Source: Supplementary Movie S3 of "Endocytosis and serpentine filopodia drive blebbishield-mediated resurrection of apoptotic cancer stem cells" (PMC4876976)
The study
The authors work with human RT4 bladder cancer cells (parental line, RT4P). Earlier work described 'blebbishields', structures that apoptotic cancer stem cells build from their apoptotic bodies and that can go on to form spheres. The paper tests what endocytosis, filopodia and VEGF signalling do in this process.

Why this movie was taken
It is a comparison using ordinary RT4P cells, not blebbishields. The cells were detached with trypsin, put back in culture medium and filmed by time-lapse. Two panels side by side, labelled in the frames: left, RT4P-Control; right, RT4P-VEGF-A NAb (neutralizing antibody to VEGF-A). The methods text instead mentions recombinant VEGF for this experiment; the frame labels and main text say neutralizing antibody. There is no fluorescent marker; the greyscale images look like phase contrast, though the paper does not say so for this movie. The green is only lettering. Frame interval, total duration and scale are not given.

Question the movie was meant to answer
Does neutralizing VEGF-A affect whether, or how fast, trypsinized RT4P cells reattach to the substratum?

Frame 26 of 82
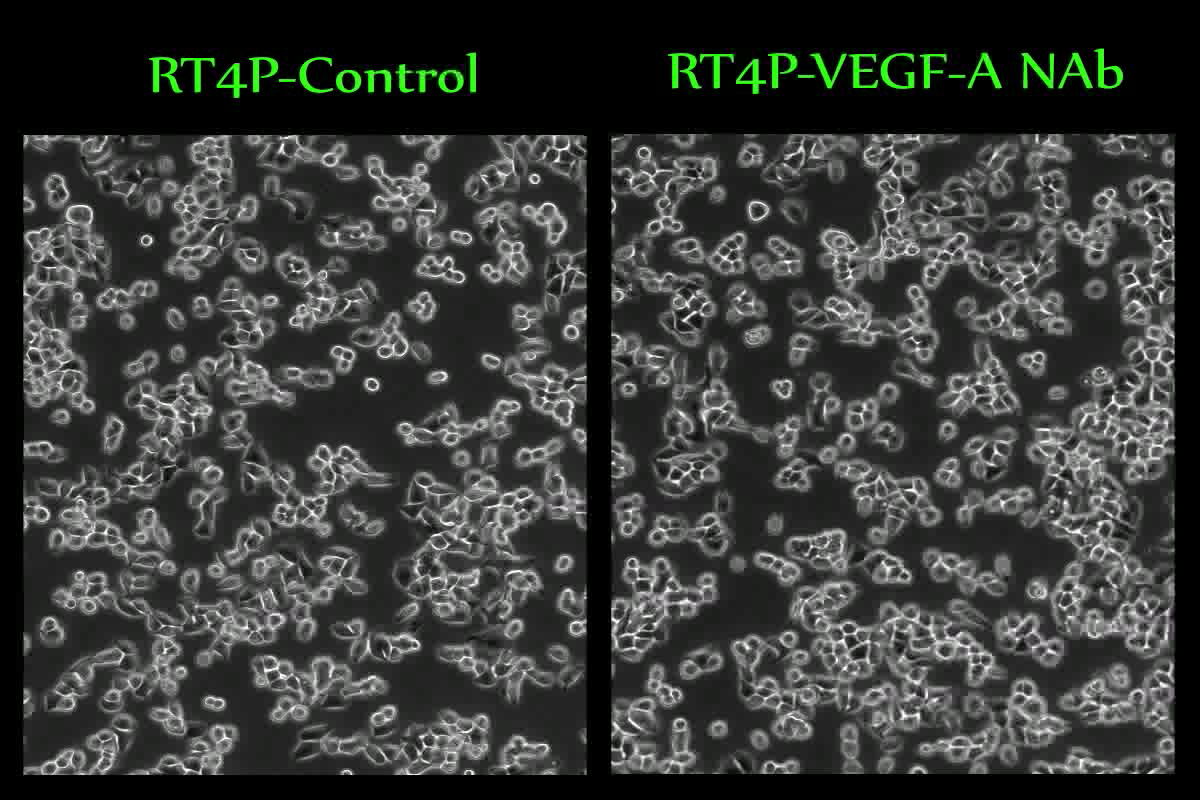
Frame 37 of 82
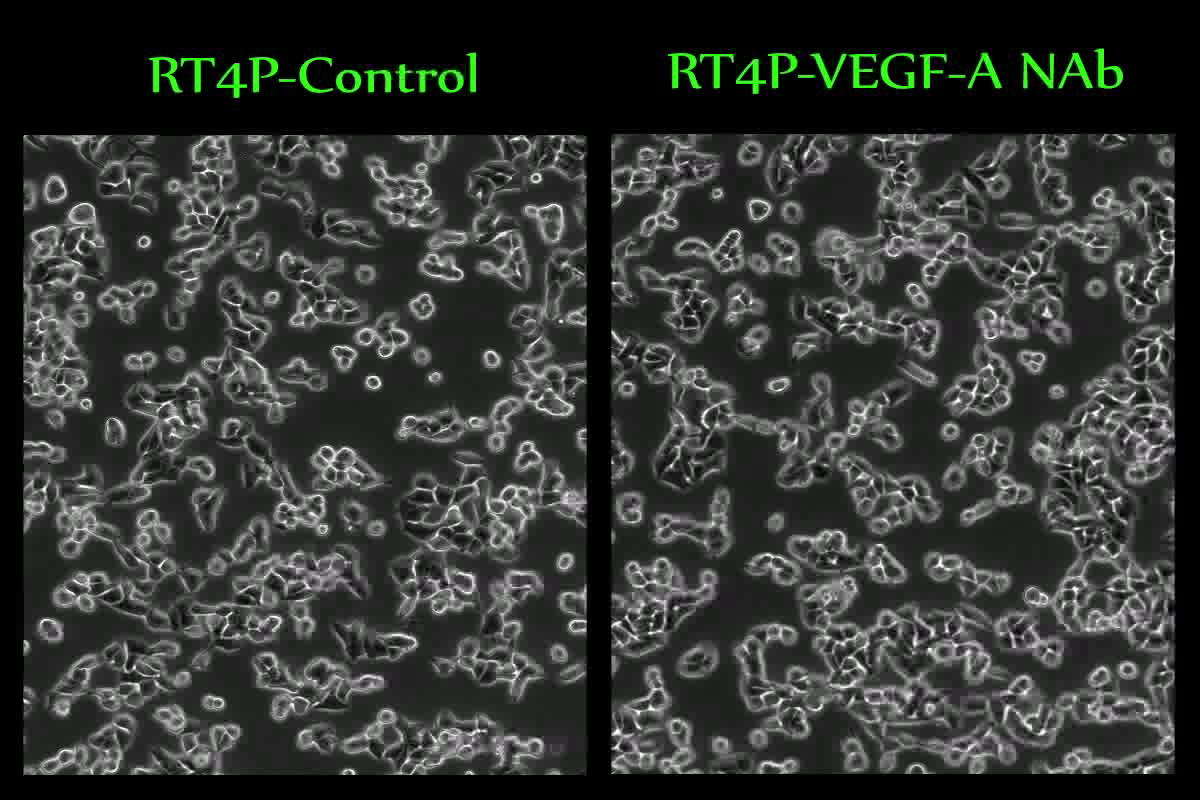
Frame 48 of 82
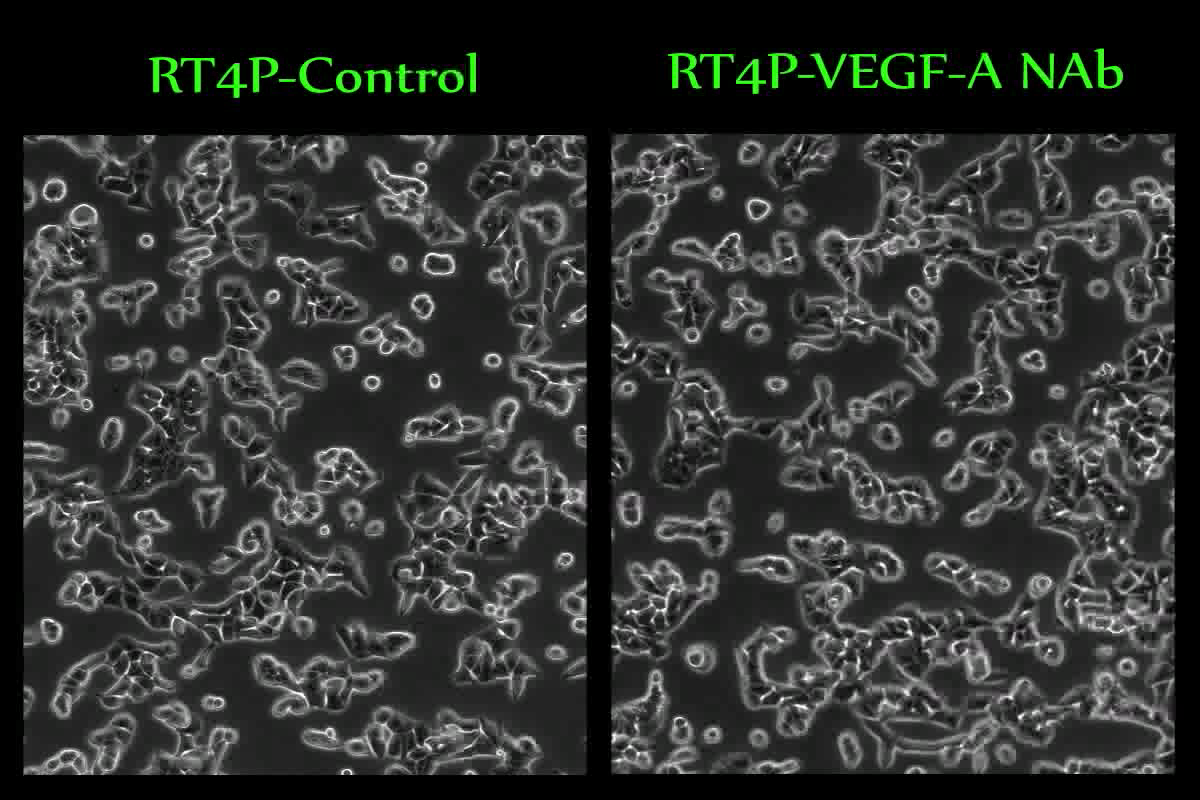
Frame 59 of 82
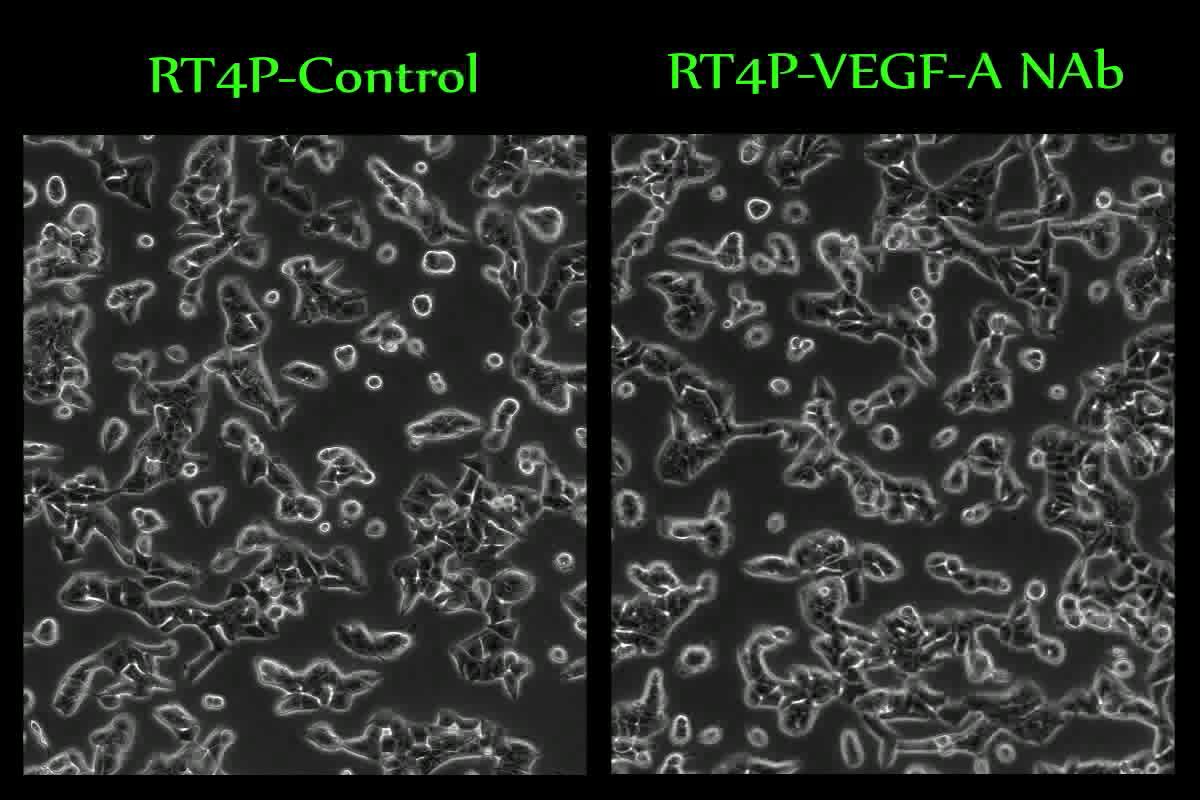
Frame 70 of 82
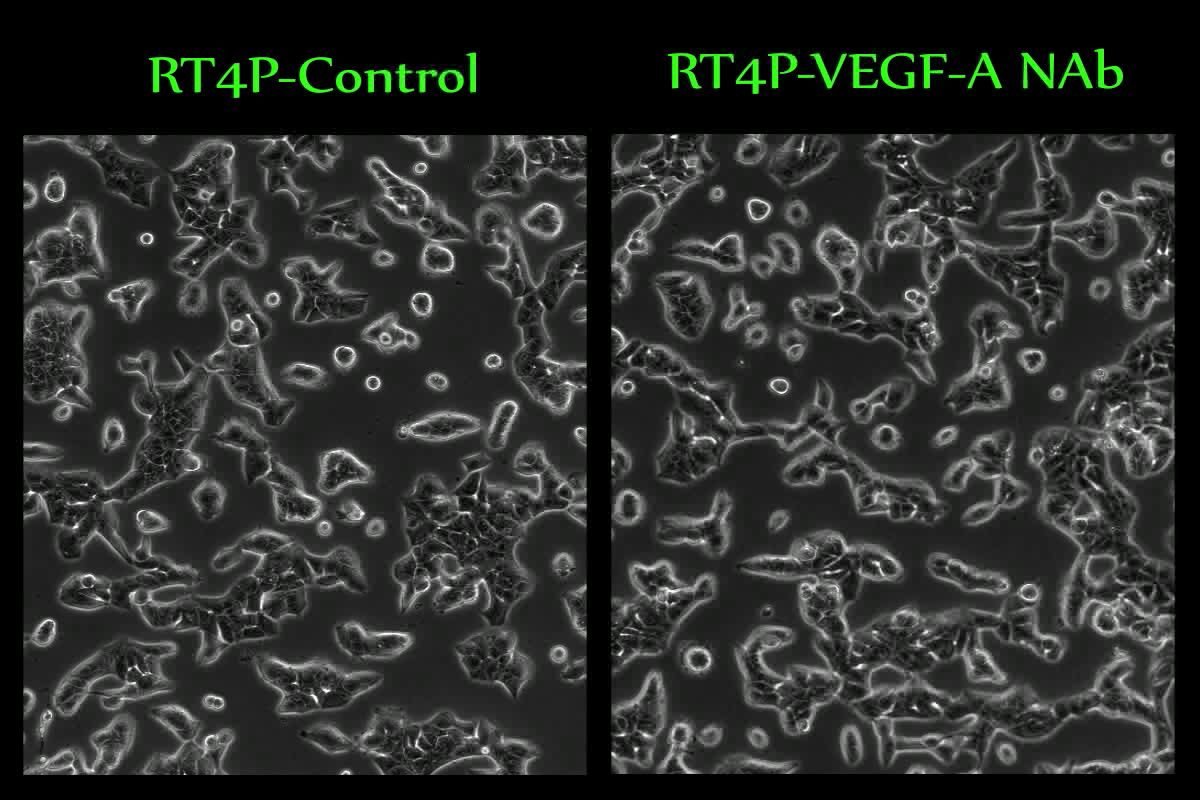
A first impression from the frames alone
One fixed round body switches between double-rimmed, two-lobed and single forms for tens of frames, then separates into two. Followed back in time, the body that splits near frames 75-77 sits at almost the same place from about frame 21. It has concentric rims at frames 21-28, is two-lobed at 31-37, looks single and round at 38-40, is elongated or lobed at 42-44, is a single ring from about 47 to 72, then becomes two bodies. Other divisions in this movie finish within a few frames, so this is not an ordinary mitosis. Possible explanations are failed cytokinesis and a later second division, a cell-in-cell (entosis-like) state with later release, or two stacked cells rolling over each other. Continuity is inferred from the fixed position. Entosis is known in detached epithelial tumour cells, but nothing here labels it.

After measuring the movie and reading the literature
Two touching cells, then probably a neighbour's division
A round body that seemed to be one cell changing shape and then splitting is best read as two touching cells that tip, overlap and tighten together, and its late "split" as an undivided round cell sliding off a second cell that itself divides a few frames later.

What cannot be tested comes first: there is no depth, membrane or nuclear label, so enclosure of one cell by another cannot be ruled out directly. All claims below concern one body in one panel.

The body is real and stays in place while panel drift is under 2 pixels, but its history must be rewritten at both ends.

At the start it is already a pair. In frames 14-18 a small round cell sits on the left end of a larger pale cell; at 19-20 it lies over it, and the body comes clear of the arm below at about 21. The double rim of 21-28 is therefore most simply one cell seen over another. At 30-31 they tip apart and show separate, unequal rims. They become a bean at 38-44, overlap again at 45-50 and present one ring from 51. Whether the second cell is still in that outline or has joined the arm I cannot tell: the projected area hardly changes.

At the end, the ring does not divide. Between 71 and 72 it moves about 15 pixels left with its radius unchanged (7.5 and 8.0), while a new outline of 7.0 pixels appears on its right. As a check, a visible division in the control panel takes one ring of 5.5 pixels to two of 3.5. Against this, the template match across the jump is only 0.61 and the radius had drifted down from 9.0 since frame 66. The right body itself cleaves at 78, and a spread lamella lies there by 80-82. That it is an arm cell in ordinary mitosis is inferred.

Merging of separate cells into one outline is found elsewhere in both panels: 4 of 18 hand-chosen bodies by a strict rule, 9 of 18 by majority. Switching back and forth is rarer: 1 of 18, a control pair just after division, looks like one ring and then lobed again. So these forms can occur without the antibody, but I do not claim that they are general.

RT4 aggregates are known to round up and compact, and in other lines this depends on E-cadherin and actin. Entosis with escape is described elsewhere; I give cell-in-cell 8%, and release of a partly enclosed live cell 6%. The source paper uses the movie for reattachment only and shows no frame of it in the figures opened. This is most likely ordinary contact between cells plus a nearby division.

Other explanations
1. Entosis or cell-in-cell with later release, about 8%.
For: concentric rims at 21-28 and 45-50; detached epithelial tumour cells; inner-cell escape is described; reversible switching is uncommon among the bodies checked (1 of 18).
Against: the small cell is outside the large one at 14-18 and again at 30-37; concentric or overlapping rims also occur at 755,335; no vacuole or crescent is resolved; the ring keeps its radius at 72.

2. Failed cytokinesis followed by a second division, about 5%.
For: lobed and bean forms at 29-44; the control pair 437,382 shows that daughters of a recent division can look like one ring.
Against: two unequal bodies before frame 21, no mother cell seen, ring not halved at 72.

3. The ring is a mitotic cell that divides at 72-74, about 10%.
For: bright and refractile; radius falls slightly before 72; two bodies afterwards.
Against: 7.5 becomes 8.0 px plus a new 7.0 px body, against 5.5 becoming 3.5 and 3.5 in the control division; the ring had been round for about 20 frames; the right body itself cleaves 4-6 frames after appearing.

4. Replacement by a different cell between frames, about 2%: no gap in the track, frame interval unknown.

5. Compression, focus or drift as the whole cause, under 1%: drift measured; blocks blur inner rims but cannot make the two separate rims at 30-31.

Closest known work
Nearest: PMC5572239 (passages opened). RT4 cells gather into an aggregate within 24 h and compact to a round spheroid by 48 h. Same line, same tightening; differs in many cells on non-adhesive surfaces. What is left as new is only that small groups of a few RT4 cells do something similar on a dish, which is not a finding of note.

PMC6361217 (passages opened): aggregation and compaction driven by E-cadherin, actin and microtubules. Same process, other cell lines.

PMC7563411 (passages opened): review stating that inner entotic cells can divide inside or escape the host. It would match the entosis idea, which the images do not support.

PMC5505699 (abstract, a check, and a few passages): mitosis-driven entosis. Related only if one cell were really inside the other.

PMC6481720 and PMC3722483 (search abstracts only): suspended cell doublets and cadherin-driven contact expansion; not opened.

PMC4876976 (source): does not discuss the event.

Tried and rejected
- Outline tracking at threshold 90: merged with neighbours at 21-31, 36-37 and some of 59-69; used only where separate.
- Lumen counts as a test for one or two cells in the target: depend on threshold and fail when rims open. Applied to 18 other bodies they gave 4 strict or 9 majority merges, and did not support listing 437,382, which ends with two lumens; my earlier count by eye of about 9 had included it.
- Projected area as a test of cell number: not decisive, since a triplet at 780,385 falls from 390 to 270 px on merging with no seen loss.
- Template matching as a test of division: not decisive (0.72 even for the visible cleavage at 77-78). Ring radius with a control division was used instead.
- Other movies: different material.

